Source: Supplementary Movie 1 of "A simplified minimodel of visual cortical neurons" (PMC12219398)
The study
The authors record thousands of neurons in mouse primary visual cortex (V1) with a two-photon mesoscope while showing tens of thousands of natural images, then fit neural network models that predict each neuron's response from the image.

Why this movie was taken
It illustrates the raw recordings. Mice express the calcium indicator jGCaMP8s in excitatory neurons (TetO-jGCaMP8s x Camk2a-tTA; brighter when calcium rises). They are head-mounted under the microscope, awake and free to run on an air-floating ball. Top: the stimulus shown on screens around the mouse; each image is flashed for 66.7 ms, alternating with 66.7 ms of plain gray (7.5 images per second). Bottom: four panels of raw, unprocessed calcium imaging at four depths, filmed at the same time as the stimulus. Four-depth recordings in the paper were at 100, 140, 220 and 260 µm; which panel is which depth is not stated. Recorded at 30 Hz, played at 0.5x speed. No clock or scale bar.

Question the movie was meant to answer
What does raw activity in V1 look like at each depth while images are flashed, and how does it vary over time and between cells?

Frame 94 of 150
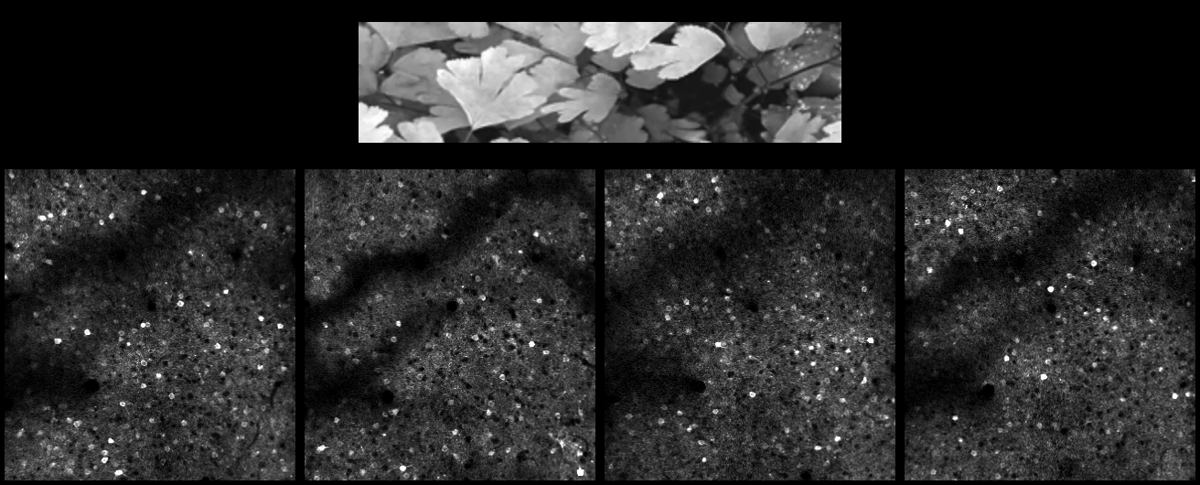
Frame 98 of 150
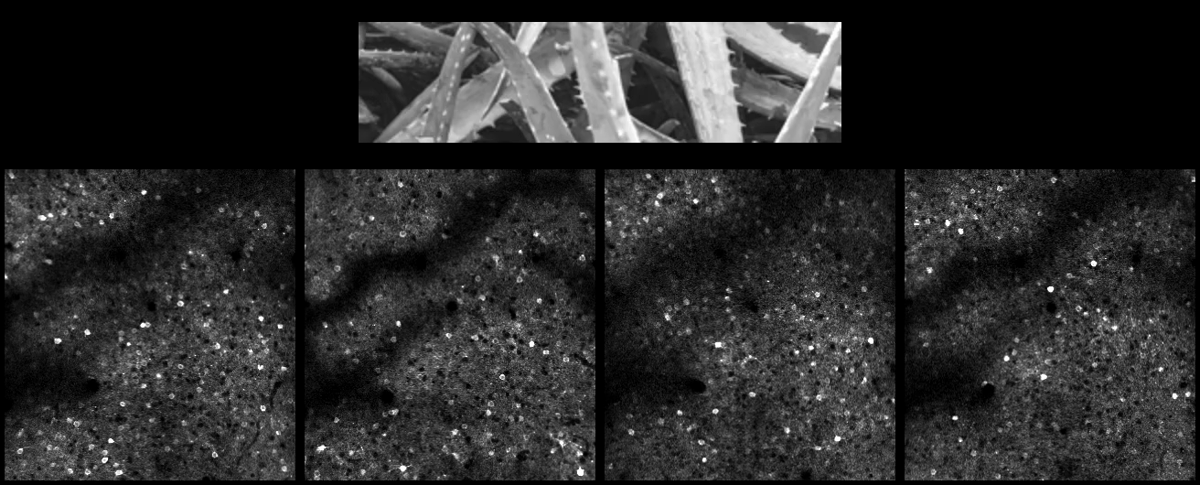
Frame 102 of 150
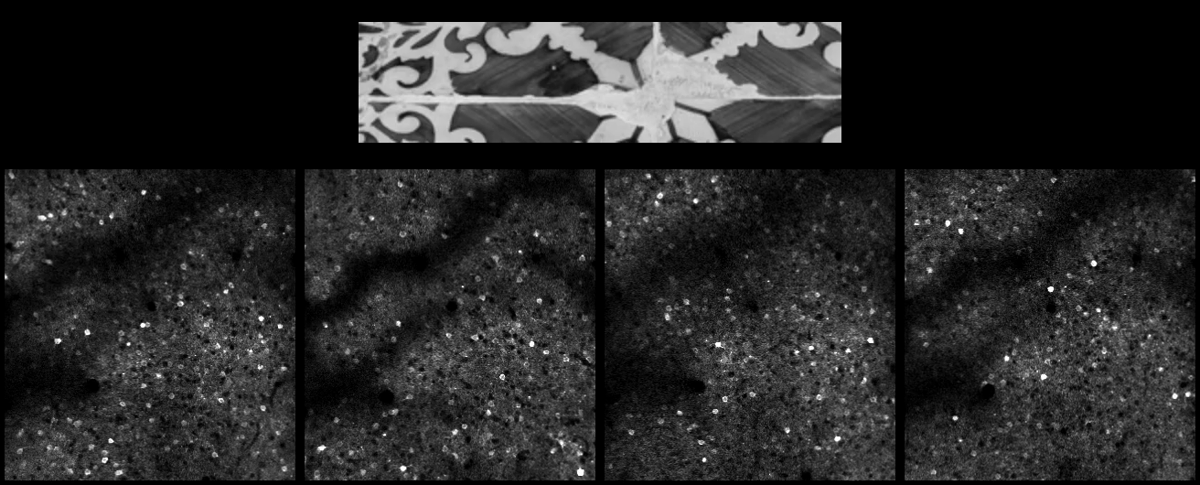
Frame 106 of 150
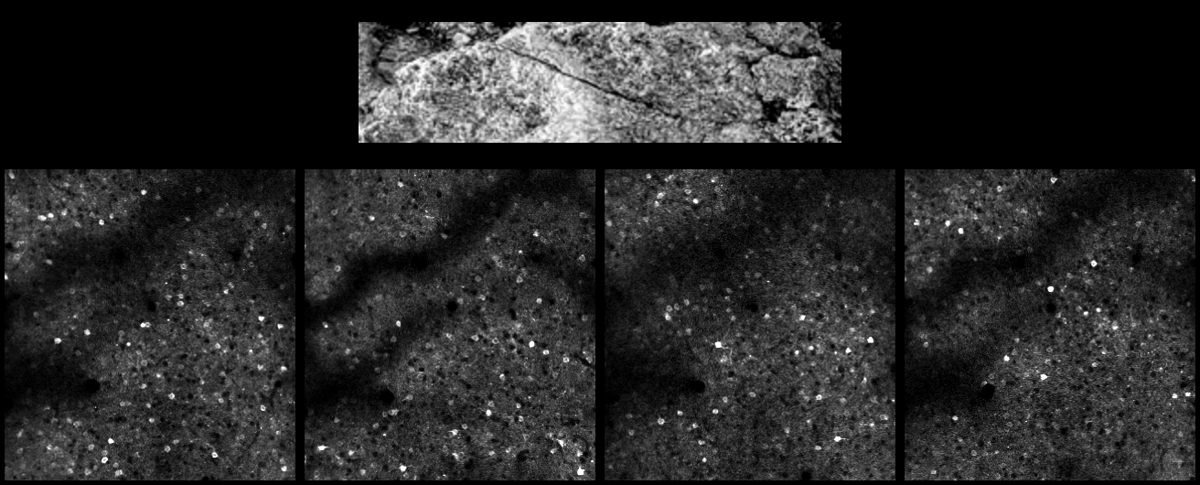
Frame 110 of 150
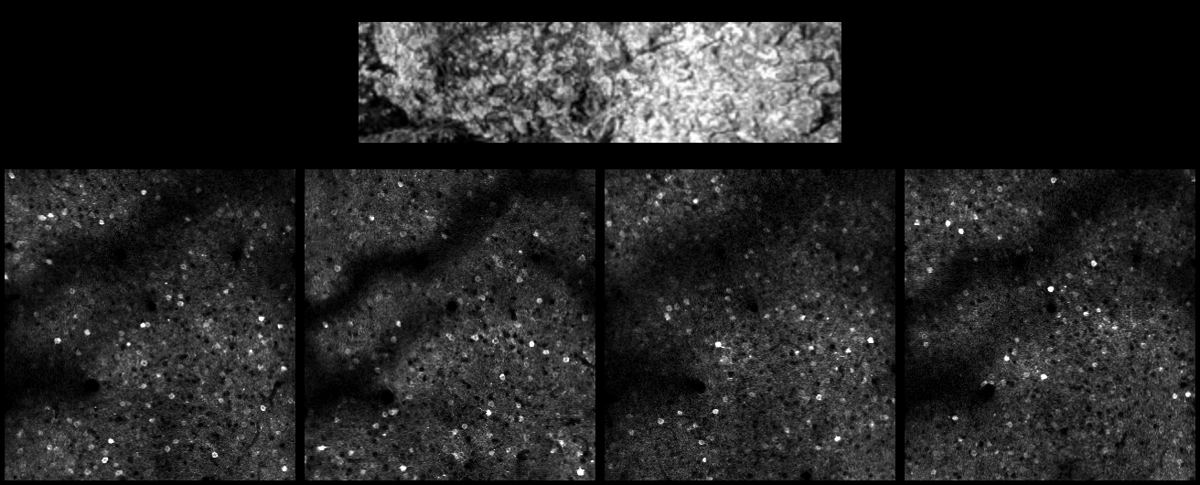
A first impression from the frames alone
Population responses alternate fail/respond over six successive images, a possible period-doubled rhythm near 3.75 Hz. Seen, from the frame-by-frame notes: the 13th image adds almost nothing, the 14th evokes a response, the 15th none, the 16th a response, the 17th almost none, the 18th a strong one. At 7.5 images per second this is one response per two images, about 3.75 Hz, during the lowest-baseline part of the movie. It stops when the 19th to 23rd images each evoke a rise. Picture content does not obviously explain it: the 17th and 18th are both dense full-field rock-like textures, and the bold high-contrast 15th (aloe) fails. Established: awake mouse V1 layer 2/3 can show 3-5 Hz membrane oscillations linked to reduced responsiveness, and circuits with slow inhibition or adaptation can follow every second stimulus. Inference: V1 may have briefly entered such a state, so that images falling in the inhibited phase fail. Six images are few, and alternation can arise by chance.

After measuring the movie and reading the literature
Six images alternate weak and strong, perhaps by chance
In one 0.8-second stretch the overall glow of mouse visual cortex rose weakly, then strongly, to six successive pictures, but this single run is not clearly more than chance and many cells still answered the weak pictures.

The decisive tests cannot be run: no image repeats, one flash rate, no pupil or field potential, and no second movie. What follows rests on one run of six images among 26, in one mouse.

The pattern itself is in the pixels. After correcting for indicator decay, the neuropil rise for images 13 to 18 is 0.11, 0.21, 0.06, 0.16, 0.03 and 0.23. All 4 panels and 27 of 36 subregions alternate strictly, though they share one signal. Lateral motion is under a tenth of a pixel and frames are not spliced; axial motion was not measurable.

Two details need changing. The 'failed' images are weak rather than absent, with images 15 and 17 adding a small, late rise. And the run covers the decline in baseline, ending at the minimum.

Is it a rhythm? Not shown. A run this long appears somewhere in 82% of shuffles. By size this is the strongest window in the movie, but allowing for the search gives P 0.13-0.20 with the main settings. It falls to 0.02-0.05 for some choices and disappears when the response window starts one frame later. Lag-1 correlation lies within chance, and 15% of surrogates match the 3.5 Hz peak. These negatives are limited: a six-image alternation of this size would be caught only 23-46% of the time, while one lasting 23 images would be caught at least 90%. A sustained rhythm is therefore unlikely; a brief one is not excluded.

Single cells argue against a complete gate. On the weak images 124-149 of 1132 detected spots exceed threshold, against 31-37 in the negative tail; strong images give 141-182. Cell patterns are slightly more alike two images apart, but not reliably (P 0.08).

I infer ordinary variation in picture drive and shared gain that happened to alternate (about 75%). Content and gain cannot be separated here: contrast in the left third of the picture correlates best with response (rho 0.40), but that is the best of 35 tests, and the similar rock textures 17 and 18 differ strongly.

The paper's text and five figures do not report this. The nearest opened result is 5-Hz bouts in awake mouse V1, with related work on familiar gratings, human flicker subharmonics and shared gain. The full recordings could settle it: subtract each repeated image's mean and test for alternating gain.

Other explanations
1. Picture content alone fixes which images are weak (about 40%; a part of the 75%). For: recorded V1 regions see the periphery of one hemifield in mice 3-5; 4-8 degree contrast in the left third of the picture tracks detrended response at rho 0.40. Against: that is the best of 35 uncorrected tests, and images 17 and 18 have near-equal band energy (20.6, 19.9) but responses of 0.03 and 0.23. Untested with repeats.

2. Intrinsic 3-5 Hz state (about 10%). For: 3.5 Hz peak in frames 90-117 and a small 3-3.5 Hz peak in gray frames 12-39. Against: gray power is about 20 times smaller (10.6 against 226), the 28-frame record has coarse frequency resolution, and surrogates match the peak in 15% of runs. Frequency cannot be separated from half the flash rate.

3. True period doubling by adaptation or slow inhibition (about 8%). For: cell-pattern contrast 0.157, largest of 18 windows. Against: search P 0.08, within-six P 0.10; absent in the next eight images at the same flash rate.

4. Motion, focus or display artefact (about 5%). Against: lateral shifts at most 0.09 px, with no consistent correlation in sign along one axis; the other axis is weakly negative in all four panels (-0.09 to -0.39), though its amplitude is tiny. Axial motion at stride rate is untested.

5. Slow indicator decay hiding responses (about 2% as sole cause). The alternation survives decay correction with tau 0.15-0.5 s.

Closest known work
Nearest opened: PMC12894671: V1 voltage imaging in awake mice shows 5-Hz bouts, spontaneous (median 0.025 per second) and stimulus-evoked. Same: area, awake animal, low-frequency rhythm. Differs: voltage, isolated 200 ms gratings; the passages read report no train of different pictures or alternate failure. Left as new, if real: alternate-image responses of V1 population calcium in a 7.5 Hz stream of different pictures.
PMC8018737 (opened): familiar gratings evoke 5-Hz Vm oscillations with reduced firing; it cites Einstein et al. 2017 for 3-5 Hz oscillations reducing V1 responses, in high and low arousal alike.
PMC5444194 (Einstein et al. 2017; could not be opened): known only through the two papers above.
PMC5187367 (opened): subharmonics in human flicker EEG with a neural mass model. Differs: human EEG, steady flicker.
PMC4534383 (opened): shared multiplicative gain and additive offset in cat and mouse visual cortex; the ordinary account of shared variation.
PMC7018721 (abstract only): sparse, variable populations for natural images in mouse V1.

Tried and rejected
Splice or repeated frames: none. Lateral motion: at most 0.09 px with a working control; the first motion measure returned exactly zero without a control and was discarded.
Picture energy in five bands and seven regions: no strong predictor.
Global failure at cell level: rejected, allowing for noise by the negative tail.
Odd/even cell patterns: suggestive, search P 0.08.
Image repeats: none usable (highest correlation 0.38; mirrored 0.63, not pursued).
Detrended shuffle with P 0.039 was replaced because surrogates were not re-detrended; corrected 0.13-0.20.
Power of the chance tests: low for six images, high for 23.

